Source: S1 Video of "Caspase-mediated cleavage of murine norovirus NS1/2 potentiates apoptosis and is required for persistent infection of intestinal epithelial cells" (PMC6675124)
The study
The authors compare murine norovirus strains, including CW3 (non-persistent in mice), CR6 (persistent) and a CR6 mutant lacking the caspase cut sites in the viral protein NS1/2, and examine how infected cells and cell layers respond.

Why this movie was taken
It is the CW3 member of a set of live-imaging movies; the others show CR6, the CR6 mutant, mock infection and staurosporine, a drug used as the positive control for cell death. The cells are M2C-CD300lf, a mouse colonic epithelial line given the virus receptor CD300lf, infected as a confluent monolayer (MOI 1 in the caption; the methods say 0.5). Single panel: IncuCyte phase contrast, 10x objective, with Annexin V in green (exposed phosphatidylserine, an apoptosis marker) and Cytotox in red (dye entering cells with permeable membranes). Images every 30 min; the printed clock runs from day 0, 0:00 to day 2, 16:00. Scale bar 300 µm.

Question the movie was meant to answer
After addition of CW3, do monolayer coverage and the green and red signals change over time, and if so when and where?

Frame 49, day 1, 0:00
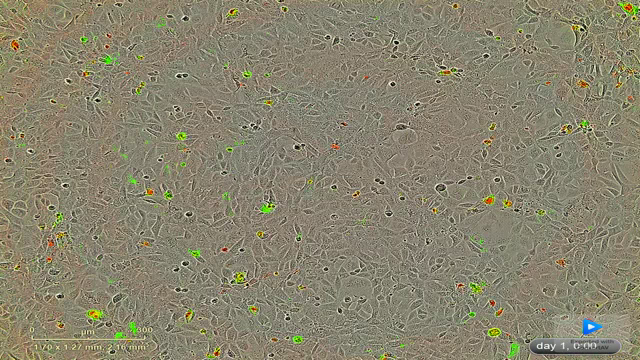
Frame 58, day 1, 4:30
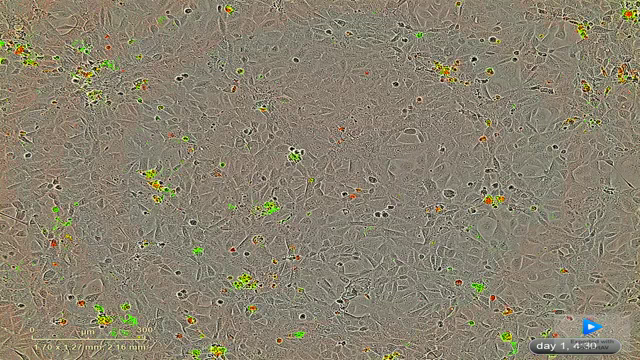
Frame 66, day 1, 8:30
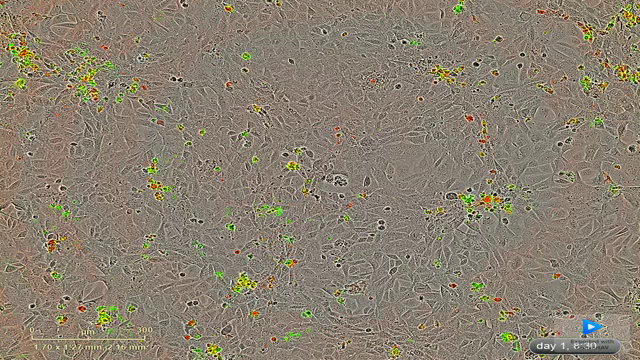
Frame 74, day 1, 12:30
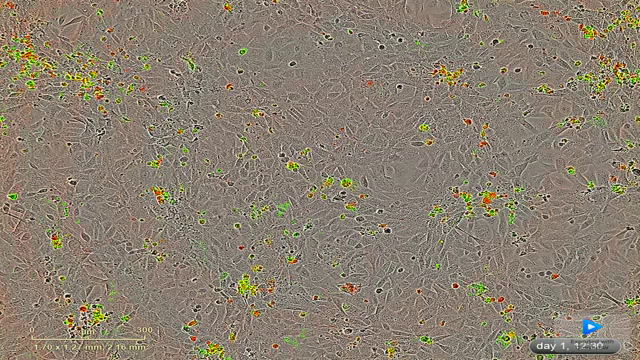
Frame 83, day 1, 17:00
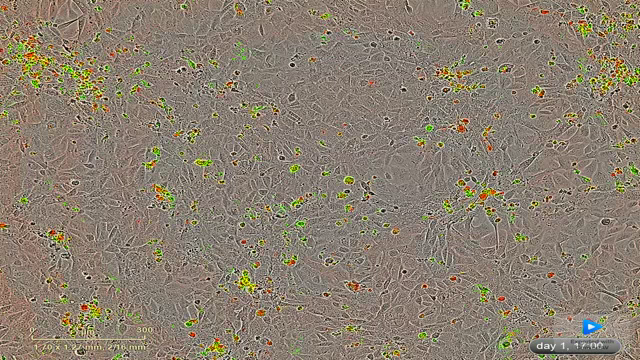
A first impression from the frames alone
Some leak-first corpses keep Cytotox for about 40 h and never clearly bind Annexin V, while other corpses lose Cytotox within hours. Seen: the compact body is Cytotox-positive by frame 48 (day 0, 23:30) and can be followed at nearly the same place, with slow drift, in almost every sheet to frame 130 (day 2, 16:00). A lower-left body, Cytotox-positive from about day 1, 1:30, is also still bright at the end. Neither gains obvious Annexin V. Other corpses, by contrast, keep Annexin V and lose Cytotox after about 1 to 7 h, and one leak-dominant cell beside the smooth area also fades quickly. Known: apoptotic nucleases fragment DNA, and Annexin V should reach inner-leaflet phosphatidylserine in a ruptured cell. Inference: these may be a distinct corpse class, with DNA not degraded and little accessible membrane left (naked or condensed nuclei), made by a non-apoptotic or nuclease-poor death. Cytotox totals would then be weighted toward this class late in the movie.

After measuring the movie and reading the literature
Some dead cells stay red for forty hours
In one movie of norovirus-infected gut cells, three followed dead cells stayed stained by a DNA dye for about 38-45 hours with little apoptosis marker, but some marked corpses also lasted long, so a separate class of corpse is not shown.

When an infected epithelial cell dies, its membrane may expose phosphatidylserine, which binds green Annexin V, or leak, letting red Cytotox reach DNA. The first reader saw two CW3 corpses that stayed red for about 40 h without turning green and proposed a death that spares DNA. No stain for DNA breakdown, caspases or membrane exists here, so that cause is untested.

The bodies are real. The compact one is a cell that rounds at frames 43-44, is red by 45, and is tracked in 84 of 84 later frames with green near background. The larger one rounds at frame 50 and is red at 52; it persists with weak green and a labelled neighbour touching it. A third, near 491,297, lasts 91 of 91 frames. Of three bodies, two are nearly free of green.

The contrast with other corpses is only a tendency. Among 126 isolated CW3 tracks, 8 of 28 red-only, 10 of 27 intermediate and 8 of 71 double-labelled bodies lasted at least 30 h. Lower Annexin V does go with longer life in CW3 (Spearman -0.30), which speaks for the reader. Yet 20 of 28 red-only bodies did not reach 30 h, and the tendency is missing in CR6 (18/52 red-only, 75/191 dual) and the mutant (9/46, 15/58). One corpse, followed by eye, leaked first, gained a green rim within a few hours, partly lost it, and stayed red for 48 h: label state is not fixed through a corpse's life.

Staurosporine, the apoptosis control, cuts both ways. Annexin V-positive corpses there held red for roughly 13-25 h, so retention for many hours is compatible with apoptosis, but the three viewed then turned green, sooner than the CW3 bodies. The tracker gives longer values (102 of 177 dual bodies at least 30 h), possibly inflated because yellow pixels count as red. In mock, deaths were too few to be a firm control.

The source paper plots Annexin V-negative permeable cells (8.88% in CW3, Fig 9D) and falling Cytotox after staurosporine (Fig 10A). The nearest opened paper, PMC6502405, shows norovirus permeabilising macrophages before caspase-3/7 activity. What remains new is three corpse durations and the lifetime counts.

The best reading, by inference, is lytic corpses at the Annexin-low end of a continuum. A separate membrane-poor death is not shown and not excluded; raw channels, TUNEL and a membrane stain would decide.

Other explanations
1. Distinct non-apoptotic, nuclease-poor corpses: about 15%. For: A, B, D go red with no earlier green; the CW3 association; staurosporine corpses viewed lose red in about 13-25 h. Against: 20 of 28 red-only bodies in CW3 did not reach 30 h, 8 of 71 double-labelled did, and the association is absent or reversed in CR6 and the mutant. Untested: DNA, caspase, membrane.
2. Annexin V hidden by display threshold, strong red or compression: about 35% as a contributor, compatible with the best explanation. For: B has core green 20-29 and no raw channels exist. Against: A is near noise while neighbours are bright green.
3. Replacement by new deaths at the same place: under 5% for A, B, D; nearly unbroken tracks and steady red.
4. Debris: under 5% for A and B, seen rounding as cells just before turning red.
5. Short lifetimes elsewhere come from detachment, loss of focus, engulfment or tracker breaks: likely contributes, not separable.

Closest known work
Nearest opened: PMC6502405 (passages). Murine norovirus in macrophages: SYTOX Green uptake from 12 h, before caspase-3/7 activity, with GSDMD-dependent pyroptosis. Same: permeability without an earlier apoptotic signal. Differs: macrophages, strain CW1, no corpse lifetime in the passages read.
PMC6675124 (source, opened): Annexin-negative permeable cells (Fig 9D) and population Cytotox decline under staurosporine (Fig 10A). Differs: no per-corpse lifetime found.
PMC5261025 (opened, passages): live Annexin V with DRAQ7 or YOYO3; Annexin V precedes dye in apoptosis. Differs: no virus, imaging up to about 24 h, no dye lifetime found.
PMC12111745 (not opened, search snippet): Annexin V-negative PI-positive cells taken as necrosis.
Left as new: only the durations for three CW3 bodies and the per-corpse lifetime counts. No paper relating dye lifetime to label order appeared in 7 searches of titles and abstracts.

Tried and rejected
Exclusive link between red-only state and long life: rejected (8/28 red-only, 8/71 dual reach 30 h); a weaker CW3 association remains. Restriction to CW3: not supported, tracker finds similar tracks in 3 of 4 other movies.
Late Cytotox increasingly weighted to red-only bodies: not seen. By bodies, the low-green share is 17.5% of 137, 12.1% of 297 and 5.1% of 354 at frames 61, 91 and 121, but crowding biases this down. By pixels the decline is milder: low-green pixels 247, 479, 641, 451 against red pixels 2,343, 5,999, 7,081, 6,506 at frames 50, 75, 100, 120 (thresholds differ).
Drift was corrected (largest step 6 px) and no splice was seen except the near-duplicate last frame. Runs 12 and 18 failed and were repeated as 19 and 20. Earlier wording corrected: 7 searches, not 8; staurosporine corpses by eye held red about 13-25 h, not 20-25 h. No tool calls remain for further tests.

